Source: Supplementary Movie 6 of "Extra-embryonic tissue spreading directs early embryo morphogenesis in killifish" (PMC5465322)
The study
The authors film early embryos of the annual killifish Austrolebias nigripinnis during epiboly. They study how the sparse embryonic cells of the deep cell layer (DCL) spread in the space beneath the enveloping cell layer (EVL), a flat extra-embryonic surface epithelium.

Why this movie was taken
It follows a single DCL cell in a living embryo at high magnification, in the vicinity of an EVL cell border. No perturbation is mentioned. The embryo expresses lifeact-GFP, which labels F-actin; the look-up table is inverted, so darker means more signal. Each frame is a maximum projection of a confocal z-stack. The thick black lines are EVL cell borders. The red circles and line, labelled 1, are the track of the followed cell (the caption calls the path grey). Other round outlines are not identified in the caption. Images are stated to be 5 min apart; no clock is printed. Scale bar 10 µm.

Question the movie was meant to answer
How does a DCL cell move, and what do its membrane protrusions do, at different distances from an EVL cell border?

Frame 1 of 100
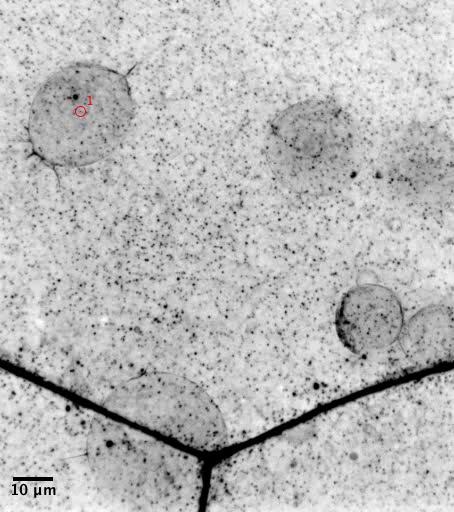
Beneath the large, flat EVL cells, sparse DCL cells migrate through a thin space over the yolk. Lifeact-GFP reports F-actin in both layers: dense actomyosin belts are expected along EVL junctions, while DCL cells carry a thin cortex and actin-based protrusions. As epiboly enlarges the EVL, the DCL cells must spread with it. They can crawl only if their protrusions find something to grip, probably the EVL underside, and its borders may offer better adhesion or a different stiffness from the broad cell faces. The movie tests this by following one cell relative to a border.

At the start, three EVL cells meet at a heavily actin-loaded vertex. The fine puncta across their faces are probably EVL cortical actin. Tracked cell 1, rounded and about 25 µm wide, lies roughly 65 µm from the nearest visible border. It extends short, actin-rich spikes from two nearly opposite sides, so it has no single dominant front and seems to be probing. Another DCL cell overlaps the vertex, bearing only fine protrusions; the projection collapses depth, so contact with the junction is not proven. A smaller round cell near the right-hand border concentrates actin in a cortical crescent, perhaps contractile. Movement cannot yet be judged.

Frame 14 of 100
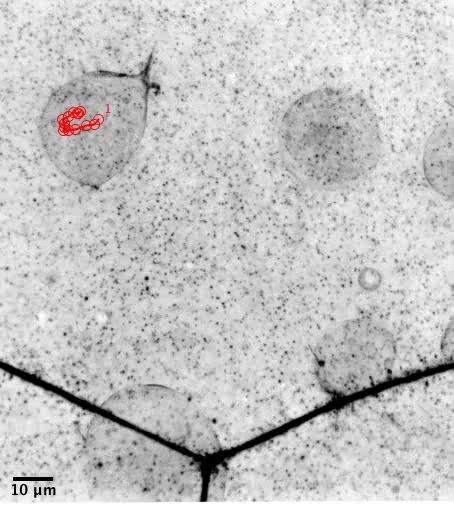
Tracked cell 1 is crawling by a contest between opposed protrusions, and so gains little ground. Both poles first lengthened their actin-rich spikes and the body stretched between them. It shifted toward the lower protrusion, then reversed as that one shrank to a nub and the upper-right one thickened and branched. The cell is now drawn into a corner there, as if that protrusion has gripped and is pulling. Its path is looped: about 18 µm of travel nets only about 5 µm over 13 intervals, leaving it still roughly 65 µm from the border.

The smaller cell left behind the round body it had been touching and moved about 10 µm to the border. An actin-dense protrusion reached the junction first, then the cell came to lie along it, suggesting that the border offers adhesion. Its cortical crescent faded within two frames, so it was transient.

The vertex cell raised and withdrew spikes without leaving, so protruding alone does not produce movement.

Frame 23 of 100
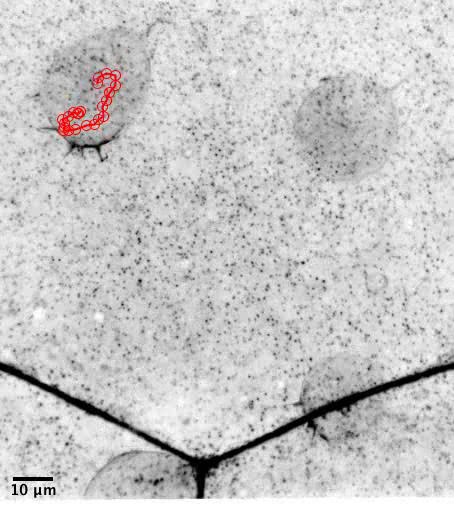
Tracked cell 1 travelled up its winning protrusion and then reversed its polarity. The thickened protrusion loaded with F-actin, the opposite nub disappeared, and the cell moved about 12 µm in roughly half an hour, probably hauling itself on that grip. The protrusion then split into thin spikes with less actin, while a dense actin band appeared along the flank facing back. Short spikes sprouted from that side, and the cell has now turned back toward it, trailing one faint process. The band could first have been a contractile rear, but it became the new front. This persistence is short-lived, and the run took the cell farther from the border.

The smaller cell sent branched protrusions past the junction, and its body now straddles it, so the border offers a foothold without being a barrier.

The vertex cell has meanwhile slid about 15 µm, clearing one border but still close to the vertex, so border contact does not hold a cell indefinitely.

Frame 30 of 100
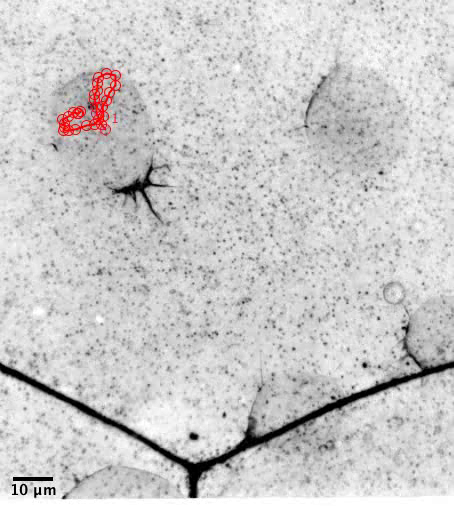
Tracked cell 1 has turned its broad actin band into one focused front and is following it toward the EVL border. Over about 35 min the scattered spikes gathered into a dense, branching protrusion, the trailing process vanished, and the cell moved about 12 µm, undoing most of its outward run. The front lost F-actin for one frame and then rebuilt a star of spikes up to about 10 µm long, so its actin turns over while polarity holds. The tips remain roughly 50 µm from the border, so this turn began without visible contact there.

The straddling cell lost its protrusions across the junction and formed a new front facing the vertex. That front's foot reached the border and concentrated F-actin there as the cell slid roughly 12 µm along it, consistent with the border serving as an adhesive track. A newly arrived cell also spreads a thin sheet and an actin-rich process onto the border. The vertex cell continues to slip away.

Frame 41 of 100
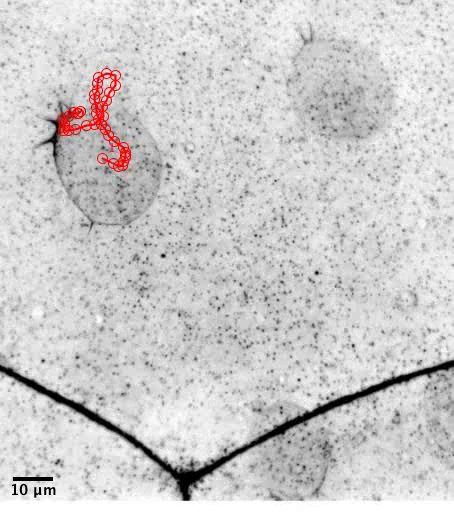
Tracked cell 1 abandons its run toward the EVL border by reversing polarity through its rear cortex. Its border-facing front rebuilt dense F-actin and spikes for about 35 min while the cell advanced roughly 10 µm. An F-actin band about 15 µm long then lit up along the trailing cortex while that front still bore spikes. Within 5 min the band had faded and the old front had shrunk to a thin spike; a spiked front then loaded with F-actin at the band's flank end, and the cell turned and moved about 5 µm toward it. As in the first reversal, actin along the rear preceded the new front. The lower tips stopped some 40 µm short of the border, so no visible border contact caused the reversal; the fronts probably compete for actin regulators or for grip.

Both cells at the right-hand border instead crossed it. Each built an actin-dense protrusion beyond the junction, then its body followed. In the nearer cell, the foot toward the vertex faded first, and the crossing protrusion later flattened into a leading arc. This weakens my idea of the border as a track: the hold was brief, and cells pass beneath it.

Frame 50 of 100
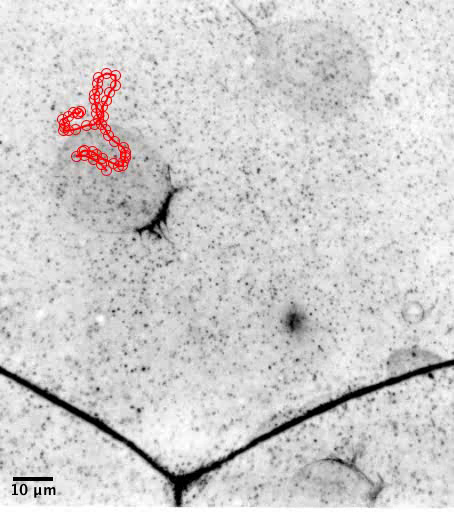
Tracked cell 1 has reversed polarity again, rebuilding its front from the flank that had been its rear. The cell first followed its dense front about 6 µm while that front thinned into separate spikes. Then F-actin thickened along the opposite cortex, broke into two spiky clusters within about 10 min, and merged into a dense, spiked crescent. The cell has turned and moved back about 8 µm. This repeats the earlier reversals, so a band of rear cortical actin may signal a coming front here, perhaps a local switch from contraction to branched assembly. A thin spike on its lower side grew to about 10 µm within 15 min yet shrank away over the next 15 min, so length alone does not select a front. The EVL border still lies over 40 µm away.

The upper neighbour, keeping one slender process, advanced about 9 µm, so persistence varies away from borders. The crossing cell has cleared the junction and spread an actin-rich front beyond it. A diffuse actin focus appears only now beneath or within the EVL face; its source is unresolved.

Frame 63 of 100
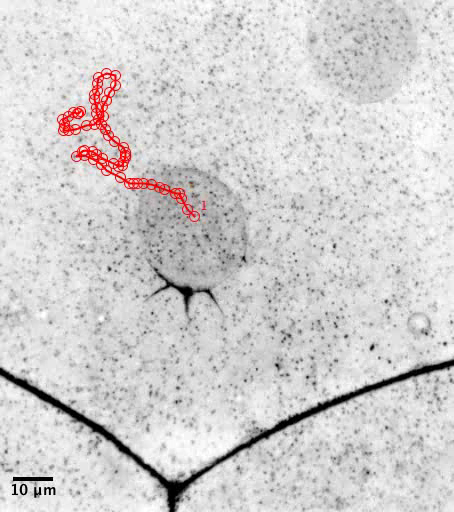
Tracked cell 1 now makes its longest sustained run, keeping its polarity while its front is repeatedly rebuilt. The dense crescent lost most of its F-actin within two frames, yet the cell moved on about 6 µm before slowing. Separate spiky clusters then formed on the same side and gathered into one front, and the cell resumed its advance. This supports fast actin turnover beneath a more lasting polarity signal.

The cell next steered rather than reversed. F-actin spread from the leading cortex along its lower flank and then split into two rival fronts. As they diverged, the cell nearly stalled. The lateral one shrank to a stub, the lower one built a star of spikes, and the body swung toward the EVL vertex. Net travel is about 25 µm in 65 min, but the tips remain roughly 35 µm from either border, so border contact did not guide the turn.

The border-crossing cells have left view, and the diffuse actin focus vanished within two frames, so it was transient.

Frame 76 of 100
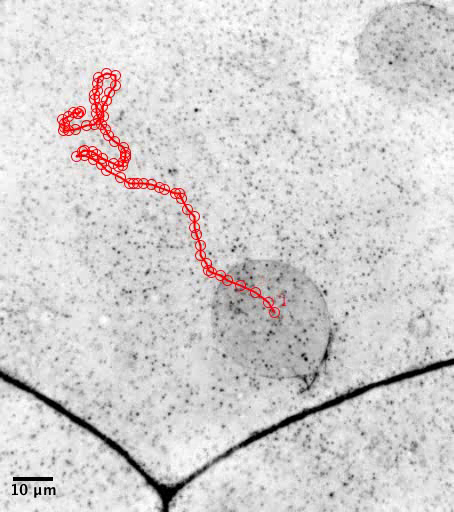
Tracked cell 1 surpasses its previous run, crawling about 31 µm in 65 min and bringing its front close to the EVL border. The star of spikes first condensed into a dense F-actin crescent and the body elongated toward it, as expected if that front was gripping and pulling. The crescent then stretched into a band along the leading cortex, F-actin concentrated at its outer corner, and the cell nearly stalled. That corner became the new front, turning the path from the vertex toward the right-hand border. Again the cell steers by shifting actin within one front rather than by reversing.

The turn began with the tips still about 20 µm from the border, so visible contact did not trigger it. The fastest steps, about 4 µm per 5 min, came as the front spread into long spikes. Most of that F-actin then disappeared, leaving a thin flank band and a small lower spike, yet the cell kept moving. The nearest spike remains roughly 4 µm short of the junction, so adhesion there is still unproven.

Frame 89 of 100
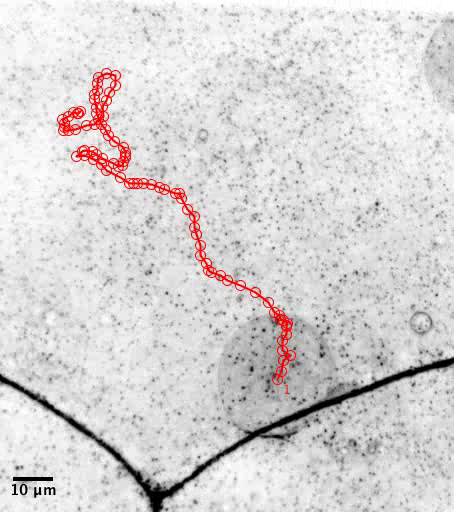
Tracked cell 1 reaches the EVL border with a single spike, gathers F-actin at that meeting point, and begins to extend beneath it, still cycling its protrusions on and off. It first crept only about 5 µm in 30 min: a spiked, F-actin-rich front built toward the junction but shrank to one small spike, the cell rounded, and it all but stopped for 10 min. A smooth actin band then thickened along the cortex facing the border and vertex, and a thin spike from its end met the junction at 405 min. Five minutes later spikes and dense F-actin clustered on the border there, one spike reaching about 5 µm beyond it, while a rival cluster stood on the flank toward the vertex.

Both had largely gone within 5-10 min, yet the body kept advancing until its edge lay along the junction. A star of spikes regrew on the vertex side, then gave way to a dense actin band beyond the border. The last half hour brought about 12 µm of travel, so the advance resumed as the spike met the border. That fits sensing or better grip at the junction, but a new front was already building, the cell moved as fast before contact, and no border bending shows pulling. F-actin still turns over within about 10 min, so any hold is dynamic. The pale lobe beside the border is unidentified.

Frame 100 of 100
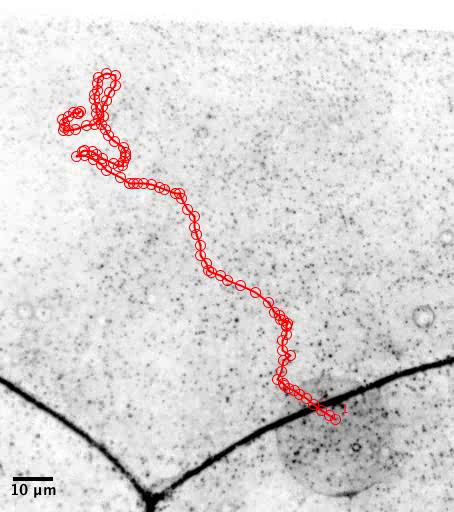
Tracked cell 1 crosses beneath the EVL border by advancing its actin-rich front into the space under the next EVL cell and then drawing its body after it. The band beyond the junction first thickened into a branched, spiked front, then lost nearly all its F-actin within 10 min. Two separate clusters rebuilt there: the one nearer the vertex faded, while the other split into spikes, and a thin cortical line appeared along the rear flank. The cell's midpoint then passed the junction, and only its rear still overlaps it. The front has dwindled to a small arc on the far side.

The cell travelled about 18 µm in 55 min, unusually straight but at most about 2-2.5 µm per 5 min, slower than its best steps before contact. The border may therefore help direction persist, probably by offering grip, but it neither speeds nor traps this cell. Because the junction does not visibly bend, traction on it remains unproven, and a similar run began away from it.

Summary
DCL cells crawl through the thin space beneath the EVL by building F-actin-rich, spiky fronts that compete, collapse and re-form. Their displacement depends mainly on whether successive fronts appear on the same side. Tracked cell 1 began rounded, with spikes at opposite poles, about 65 µm from the nearest EVL border. From 0 to 245 min it changed front repeatedly, including three cases in which actin-rich cortex facing backward preceded or became the new front. It crawled roughly 80 µm but gained only about 16 µm. From 245 to 495 min it travelled about 100 µm and gained about 85 µm, steering by shifting actin within its leading side. Its front neared the border at 375 min, a spike first met it at 405 min, a dense F-actin cluster formed on it 5 min later, and the tracked centre passed beneath it at about 480 min. F-actin at the front still came and went within about 10 min, so direction outlasted any one protrusion. Other DCL cells met, straddled, crossed or left borders, so a junction is not a barrier.

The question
The movie answers partly. Far from the border (frames 1-50) protrusions form at several sites, opposed fronts alternate and the path folds back. From frame 50 to 76 fronts recur on one side and the path straightens; this was the fastest and most sustained phase (about 2.3 µm per 5 min). Yet it began no closer than before: until frame 63 the cell stayed about 56 µm from the border, as at frames 41-50, with its tips initially over 40 µm away. At the border (frames 76-100) the cell stalls, a spike meets the junction, F-actin gathers there, a front forms beyond it and the body follows, very straight during crossing but slower (about 1.7 µm per 5 min). Proximity alone therefore does not explain persistence in this cell, though contact coincides with renewed advance. A companion movie of the study also shows a DCL cell building dense F-actin brushes where it touches a border. Adhesion and traction cannot be seen in a lifeact projection; one cell cannot establish a distance rule.

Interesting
First, cell 1 kept a similar average speed in both halves (about 1.7 and 2.0 µm per 5 min) while its directionality rose roughly fourfold. Persistence may be controlled separately from speed, perhaps by lasting Rac or PI3K polarity. In the study's movie of cells expressing dominant-negative Rac1, spikes stud most of the perimeter and the cells hardly move, so Rac1 is needed for polarised fronts; that does not show it sets persistence. Zebrafish mesendoderm cells differ: they run about 1.8 times faster than they tumble, and bleb more while tumbling (PMC5010735), whereas here new actin fronts carried the reversals. I am confident of the difference in this track, not its cause. Many tracks plus Rac or PIP3 reporters would test it.

Second, a rear actin band three times heralded the new front (frames 18-23, 38-41 and 45-50). The cortex may switch locally from contraction to branched assembly. The sequence is clear, the mechanism a guess. Myosin and Arp2/3 reporters, with acute inhibition of each, would test it.

Third, the EVL vertex sharpened between frames 1 and 100: the angle of the cell above it narrowed from about 133 to 95 degrees, its two borders bowed inward, and the vertex itself moved about 18 µm away from that cell while the far part of the right-hand border stayed almost still. Tension may have risen along the third junction, or neighbouring cells may be pushing in. The shape change is fairly certain, the forces unknown. Laser cuts of each junction would compare tensions, and DCL-poor regions would show whether DCL cells contribute.

